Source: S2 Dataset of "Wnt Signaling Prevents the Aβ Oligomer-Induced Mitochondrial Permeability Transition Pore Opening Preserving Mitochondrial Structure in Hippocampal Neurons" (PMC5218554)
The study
The authors culture hippocampal neurons from embryonic rats, expose them to amyloid-β oligomers (Aβos, linked to Alzheimer's disease), and test what the signalling protein Wnt3a does to the mitochondria, in particular to the permeability transition pore in the mitochondrial membrane.

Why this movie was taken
It is one of a pair, a control neuron and this Wnt3a-treated one. The neuron, 10 days in culture, had recombinant Wnt3a (300 ng/ml) for 24 h and was loaded with calcein-AM plus cobalt. Cobalt is meant to quench calcein in the cytoplasm, leaving the mitochondrial signal; if the pore opens, calcein should leave the mitochondria and the signal fall. Single panel, calcein only (FITC channel), in greyscale, spinning-disk confocal microscope. The printed clock runs from 0 to 590 s over 60 frames, about 10 s apart. The caption says Aβos were added at 300 s (the methods say 3 min); the methods give 10 µM. The authors measured intensity in neurites. No scale bar in the frames shown.

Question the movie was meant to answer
Does calcein fluorescence in a Wnt3a-treated neuron change after Aβos are added, and if so when, where and by how much?

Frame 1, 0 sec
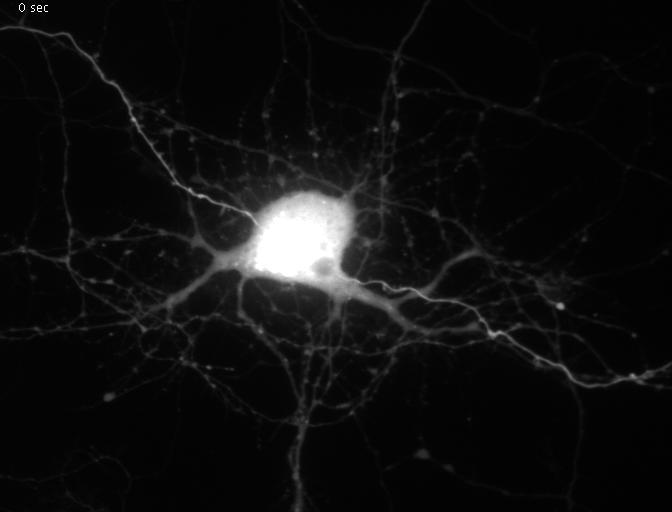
A cultured rat hippocampal neuron, pre-treated with Wnt3a for a day, is at baseline, before any Aβos. Its esterases have cleaved calcein-AM into trapped fluorescent calcein, so its membrane is intact enough to retain dye. In a healthy cell the inner mitochondrial membrane is tight: the permeability transition pore stays shut or flickers briefly, and calcein in the matrix is shielded from cobalt. Calcium overload or oxidative stress, both attributed to Aβos in other work, favour sustained opening, which lets calcein and cobalt mix and the signal fall. Wnt3a signalling inhibits GSK-3β in many cells, which could raise the threshold for opening; the movie tests whether the signal holds.

The neuron looks structurally healthy, with a rounded soma, smooth tapering dendrites and long, thin, continuous processes, probably axons, one at each side of the soma. Fine neurites, some perhaps from neighbours, carry small swellings that could be varicosities or mitochondria-rich spots. The dark round area at the soma's base may be a vacuole or the nucleus.

Calcein fills the dendrites rather evenly instead of marking separate mitochondria, so cytoplasmic dye probably remains unquenched and the signal is not purely mitochondrial. Much of the soma is saturated and could hide a modest loss, so the neurites are the better readout.

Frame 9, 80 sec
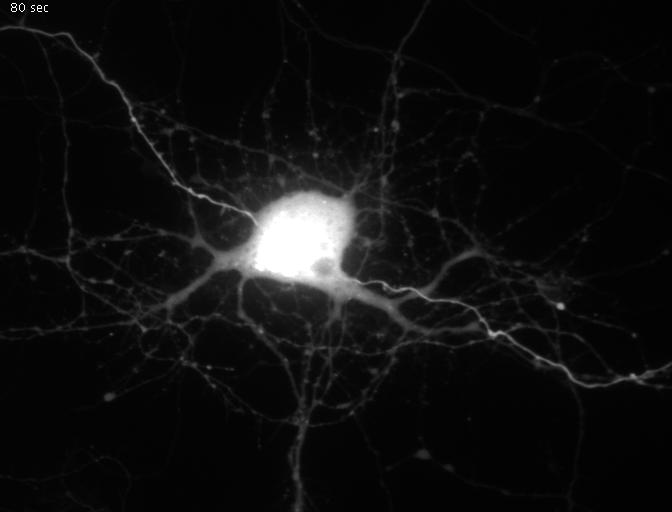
The neuron is settling at baseline and, if anything, its neurites are gaining calcein signal. Averaged over the neurites, the signal is about 2-5% above its start; one long thin process has gained about 9%, the other about 1%, while the thick dendrites are level or up to 3% down and the unsaturated rim of the soma is flat. Bleaching cannot brighten a process, so something offsets it here: esterases may still be cleaving leftover calcein-AM, or the focal plane may be settling. The plasma membrane is not leaking dye appreciably, and there is no sign of sustained, widespread pore opening. Brief flickers in single mitochondria would be missed at this sampling and with so much diffuse dye. Because no Aβos are present yet, this says nothing about Wnt3a protection; it sets the reference for the neurites, and that reference is rising slightly rather than flat.

Small dark spots in the less saturated part of the soma are probably organelles that exclude calcein, which supports the idea that much of the dye is cytoplasmic. The persistent dark round area is more likely a vacuole than the nucleus: it is small for a neuronal nucleus, and calcein usually enters nuclei through their pores.

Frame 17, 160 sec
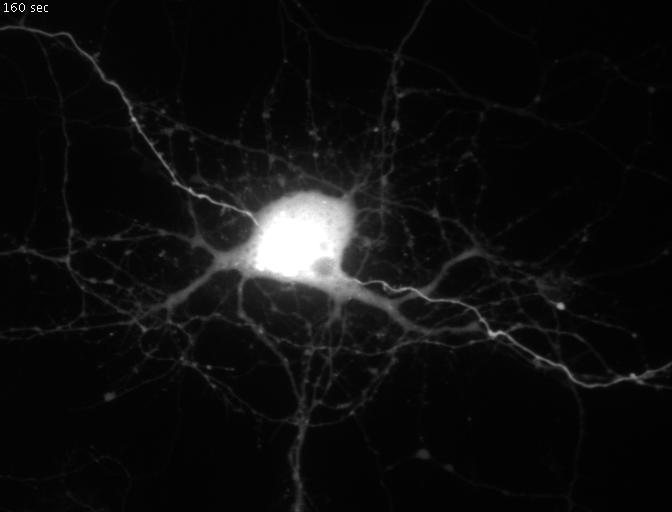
The neuron is still at rest and intact, and its compartments are beginning to part company. The two long thin processes have stopped gaining and hold a plateau, at about 101% and 109% of their starting signal. The thick dendrites nearest the soma have slipped to about 93-95%, and a few faint fine neurites to a similar level. The saturated core of the soma has shrunk a little, and a faint second dark spot above the presumed vacuole is easier to see, probably because less glare now hides another dye-excluding organelle. Nothing collapses or swells.

At 130 s the whole neuron brightens by about 1-5% and is back on its course by about 160 s. A change shared at once by soma, dendrites and thin processes is more likely illumination, focus or handling of the dish than a mitochondrial event.

Bleaching can explain the slow loss near the soma, but it should not spare the long processes, so late dye cleavage, dye movement or slow cobalt quenching probably contributes. Low-level pore opening cannot be excluded, since single mitochondria are not resolved.

Both reported addition times, 180 and 300 s, are still ahead, so none of this can be an Aβo response if either is right. A later fall in the neurites must be steeper than this to count as one.

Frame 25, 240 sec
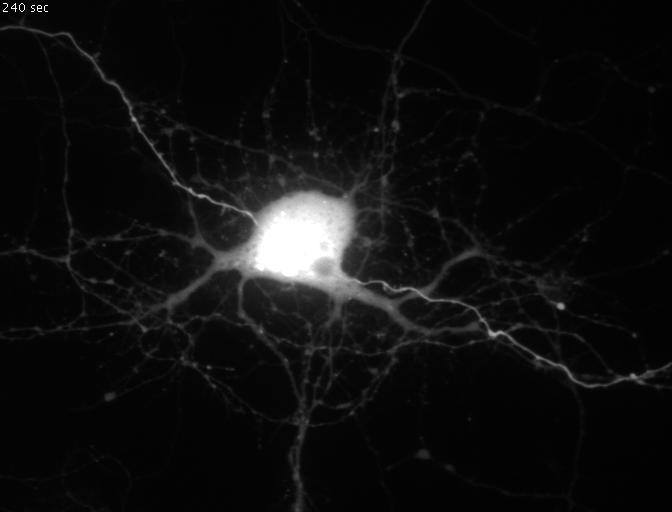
The neuron's thin processes are now clearly losing calcein. Since 160 s the two long thin processes have each lost about 3-4 points, a rate of 2-3% per minute, which ends their plateau. Two faint fine neurites fall faster, to about 85-88% of their start. The thick dendrites near the soma lose only about 2 points and stand near 91-93%. The saturated part of the soma draws back slightly, exposing the second dye-excluding spot above the presumed vacuole more clearly. All processes stay continuous and unswollen.

The interval spans 180 s, the addition time given in the methods, and there is no step there. The fall in the long processes bends in gradually from about 130 to 200 s. If Aβos went in at 180 s, the onset is therefore too smooth and too early to be pinned on them, though they could be adding to it. If the caption's 300 s is right, this is still baseline, and the neuron loses dye without any Aβos.

A fall that is faster in the thinnest neurites fits dye export, or cobalt entry, across a membrane that is large for the volume it encloses. Bleaching probably adds to it, least visibly where the soma's large store of dye can refill a dendrite. Pore opening in the thin processes is also possible.

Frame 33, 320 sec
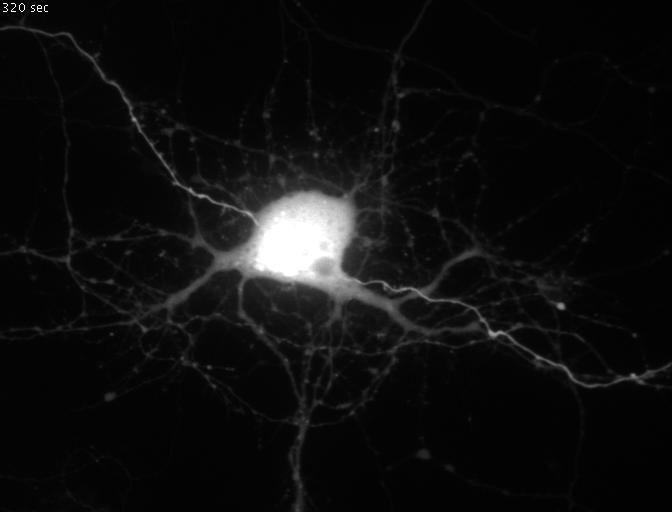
The neuron has now passed the second reported addition time, 300 s, and the calcein loss from its thin processes has steepened. Since 240 s the two long thin processes have lost about 7-8 points each, or 5-6% per minute, roughly twice the earlier rate. They now stand at about 90% and 99% of their start, and two faint fine neurites near 79%. The thick dendrites near the soma lose only another 1-2 points and stay near 90%. In the soma a third dye-excluding spot begins to show as saturation retreats. No process fragments or swells.

The steepening is gradual and sets in at about 220-280 s, with no step at 300 s. If Aβos went in at 300 s, it began before them and cannot be their effect, and the 20 s since is probably too short for oligomers to bind and load mitochondria with calcium or oxidants. If they went in at 180 s, it follows by about 40-100 s, and an Aβo response in the thin processes cannot be excluded.

Wnt3a protection therefore cannot be read from steadiness, because the thin processes are not steady. Pore opening, dye export and cobalt entry could all produce this fall. A dendrite that keeps its dye may only be masking mitochondrial loss with unquenched cytoplasmic calcein.

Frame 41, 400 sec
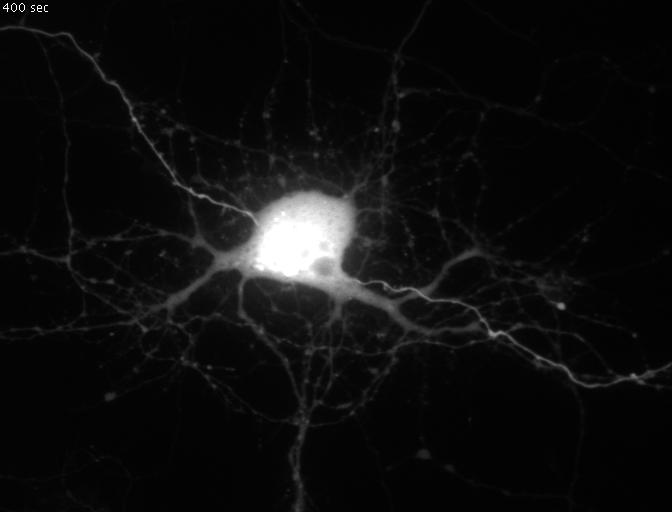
The neuron's thin processes are losing calcein fast while its thick dendrites hold, at least 100 s after Aβo addition by the caption's timing, or 220 s by the methods'. Over these 80 s the two long thin processes fall by about 8 points each, near 6% per minute, to about 82% and 91% of their start. Two faint fine neurites are near 70%. The thick dendrites near the soma lose about 1 point and stay near 89-90%. The saturated core of the soma draws back, making small dye-excluding organelles clearer.

Uniform bleaching would take a similar fraction everywhere, so it cannot be the whole story. The outer stretches of the long processes are also lower than the stretches nearest the soma, as expected if dye leaves, or cobalt enters, across the membrane of thin neurites while the soma's store refills what lies close to it. Pores opening mainly in thin processes would also fit. The decline is smooth, with no wave travelling along a process.

The dendrites and long thin processes stay smooth and unswollen. In other neurons, severe calcium overload often makes dendrites bead, so gross excitotoxic injury is unlikely so far, though milder calcium entry would not show.

The rate is at most slightly above that before 300 s, so any added Aβo effect is small. Only the control can show how much larger the fall is without Wnt3a.

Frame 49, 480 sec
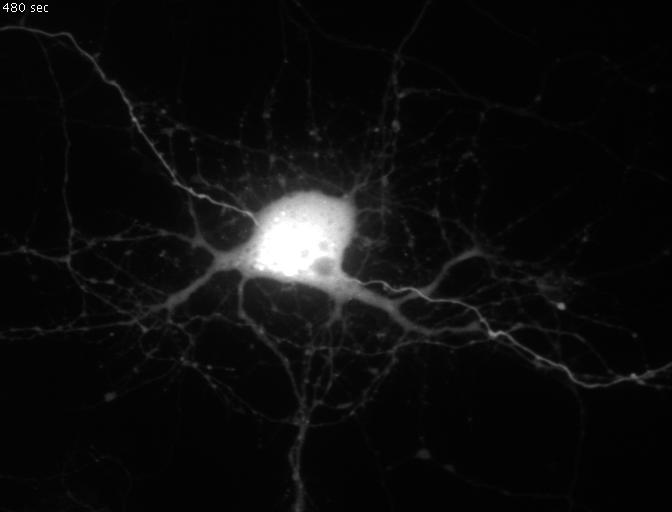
The neuron keeps losing calcein from its thin processes, now 180 s after Aβo addition by the caption's timing, or 300 s by the methods'. The two long thin processes fall a further 7-8 points, about 5-6% per minute, to about 75% and 83% of their start, and two faint fine neurites reach about 63-66%. The soma's rim and the thick dendrites near it lose about 1 point or less, with the dendrites near 89%. There is no step or spreading front, and every process remains continuous.

Fine neurites have a large membrane area for their volume, so dye export or a slow leak through the plasma membrane should drain them first and fastest, which is the pattern here. Cobalt entering by the same route would quench them in the same order. This need not mean injury, since the membrane still retains most of the dye and the processes keep their shape.

The fall has not accelerated since the caption's addition time, so there is no late, widespread pore opening of the kind that would give a sudden drop. A slow mitochondrial loss in thin processes could still be part of it, and in thick dendrites it could be hidden by cytoplasmic dye. The steadiness of the dendrites alone is therefore weak evidence that Wnt3a keeps pores shut.

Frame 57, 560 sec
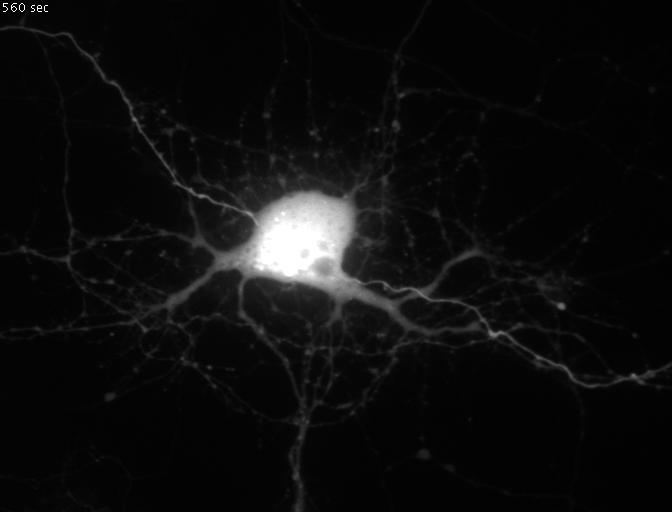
The neuron's thin processes are still losing calcein, but more slowly, 260 s after Aβo addition by the caption's timing or 380 s by the methods'. The two long thin processes lose about 5 points over these 80 s, roughly 4% per minute against about 6% earlier, and stand near 70% and 77% of their start. The thick dendrites near the soma lose 1-2 points and stay near 87%. No delayed collapse has begun. A loss that slows as the signal falls is what a process draining at a roughly constant fraction would show.

A few bright puncta near the edge of the soma persist. They could be mitochondria still holding dye, but lysosomes can trap calcein too and the puncta are close to saturation, so they only weakly support closed pores. The soma and dendrites do not swell, which argues against gross failure of ion balance, as might follow if many mitochondria stopped making ATP.

Across the movie so far, thin neurites have lost a quarter to two fifths of their signal, thick dendrites about an eighth, with no step at either addition time. Wnt3a may be restraining pore opening, but where cobalt is not quenching the cytoplasm, calcein leaving mitochondria would simply spread through the neurite and barely change its total brightness. The control neuron must decide.

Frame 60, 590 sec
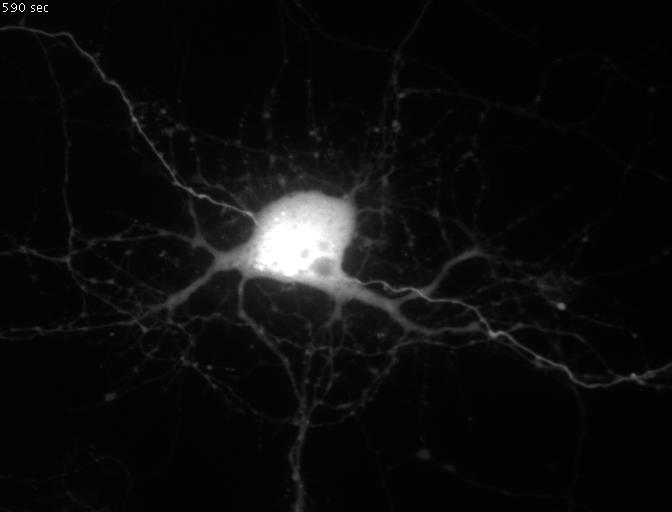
The neuron ends the movie intact but with its calcein unevenly depleted, 290 s after Aβo addition by the caption's timing or 410 s by the methods'. Over these last 30 s the two long thin processes slip another 1-2 points, to about 69% and 75% of their start. Two faint fine neurites end near 58-64%, and the thick dendrites near the soma at about 87%. The bright puncta at the soma's edge and the dye-excluding organelles persist, and no late burst of pore opening or membrane failure is visible.

For the movie's question, the neurites show no abrupt loss at any time. They gained slightly at first, began to fall between about 130 and 200 s, fell fastest from about 300 to 400 s, and then slowed. The steepening began before 300 s, so it cannot be ascribed to Aβos on the caption's timing, but it could be on the methods'. Bleaching alone does not explain why thin processes lost more than twice the fraction that dendrites lost; dye export, cobalt entry or pore opening in thin processes could.

In the paired control neuron, conspicuous thin processes fell about twice as fast after 300 s as they did here, so the pair favours a restraining effect of Wnt3a, perhaps through GSK-3β. It is one cell of each kind, and the two cells differ in how they took up the dye.

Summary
In this assay, calcein-AM enters the neuron, esterases trap it as fluorescent calcein, and cobalt should quench the cytoplasmic share. Calcein behind a tight inner mitochondrial membrane stays bright, and sustained pore opening would let it mix with cobalt and dim. Here quenching is probably incomplete: the dendrites are evenly filled, mitochondria are not resolved, and much of the soma is saturated.

The neuron, given Wnt3a for 24 h, kept its form from 0 to 590 s; no process fragmented or swelled. Its calcein did not hold evenly. Neurites gained about 2-5% in the first 80-120 s, then declined smoothly. The two long thin processes ended at about 69% and 75% of their start and faint fine neurites at about 58-64%, while thick dendrites ended at about 87-92%. The saturated part of the soma shrank by nearly 40%, revealing dye-excluding compartments. A brief brightening of the whole neuron at 130 s was probably illumination, focus or handling. Bleaching may contribute, but the larger loss in thin processes suggests that dye also left, or cobalt entered, across their membranes; pore opening there is possible.

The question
Calcein in the neurites does fall, but with no step at 180 or 300 s. In the two long thin processes the loss was about 2-3% per minute from 160 to 240 s, 5-6% from 240 to 320 s, about 6% from 320 to 400 s, and about 4% by 480-560 s. Most of the steepening set in at about 220-280 s. This is before the caption's addition time but after the methods', so whether Aβos contributed depends on which is right. Thick dendrites lost only about 1% per minute or less after 300 s.

The paired control neuron, filmed to 390 s, also gained signal at first and was already falling before 300 s. Four of its conspicuous thin processes then fell at about 9-13% per minute, against about 6% here, and stood at about 57-77% of their start at 390 s, when the two Wnt3a processes were near 83% and 92%; two fainter control processes were still near 93%. The pair therefore fits Wnt3a slowing an Aβo-induced loss, as the ligand does in other work on hippocampal neurons (PMC4419851), but not abolishing loss. One cell of each kind, different dye loading (the control soma is full of bright puncta) and unquenched cytoplasmic dye prevent a firm conclusion.

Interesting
1. Two thin processes, one on each side of the soma, start out brighter than or as bright as the thicker dendrites and share one time course, unlike the dendrites'. They could be two axons; in other work, inhibiting GSK-3β gives cultured neurons extra axons (PMC6491837). They could also be a neighbour's axon crossing the soma, or simply show the effect of calibre. Their shared time course is measured, their identity is not. Test: ankyrin-G and MAP2 staining, single-cell filling, and counts with and without Wnt3a.

2. The soma contains several rounded compartments that exclude calcein, the largest at the base of a dendrite. They could be vacuoles, swollen endosomes or lipid droplets. I am confident that they exist, but not of their type, and their gradual appearance probably reflects fading saturation. Test: LAMP1, endosome and lipid dyes, with untreated neurons for comparison.

3. Thin neurites lose two to four times the fraction that thick dendrites lose, after local background is removed, and outer stretches of the long processes lose more than stretches near the soma. Dye export or cobalt entry where membrane area is large for volume, with refilling from the soma, would explain this; so would pores opening mainly in thin processes. Confidence in the pattern is high, in the cause low. Test: traces by neurite calibre without Aβos, with varied illumination, with an inhibitor of dye export, and with cyclosporin A to block the pore.

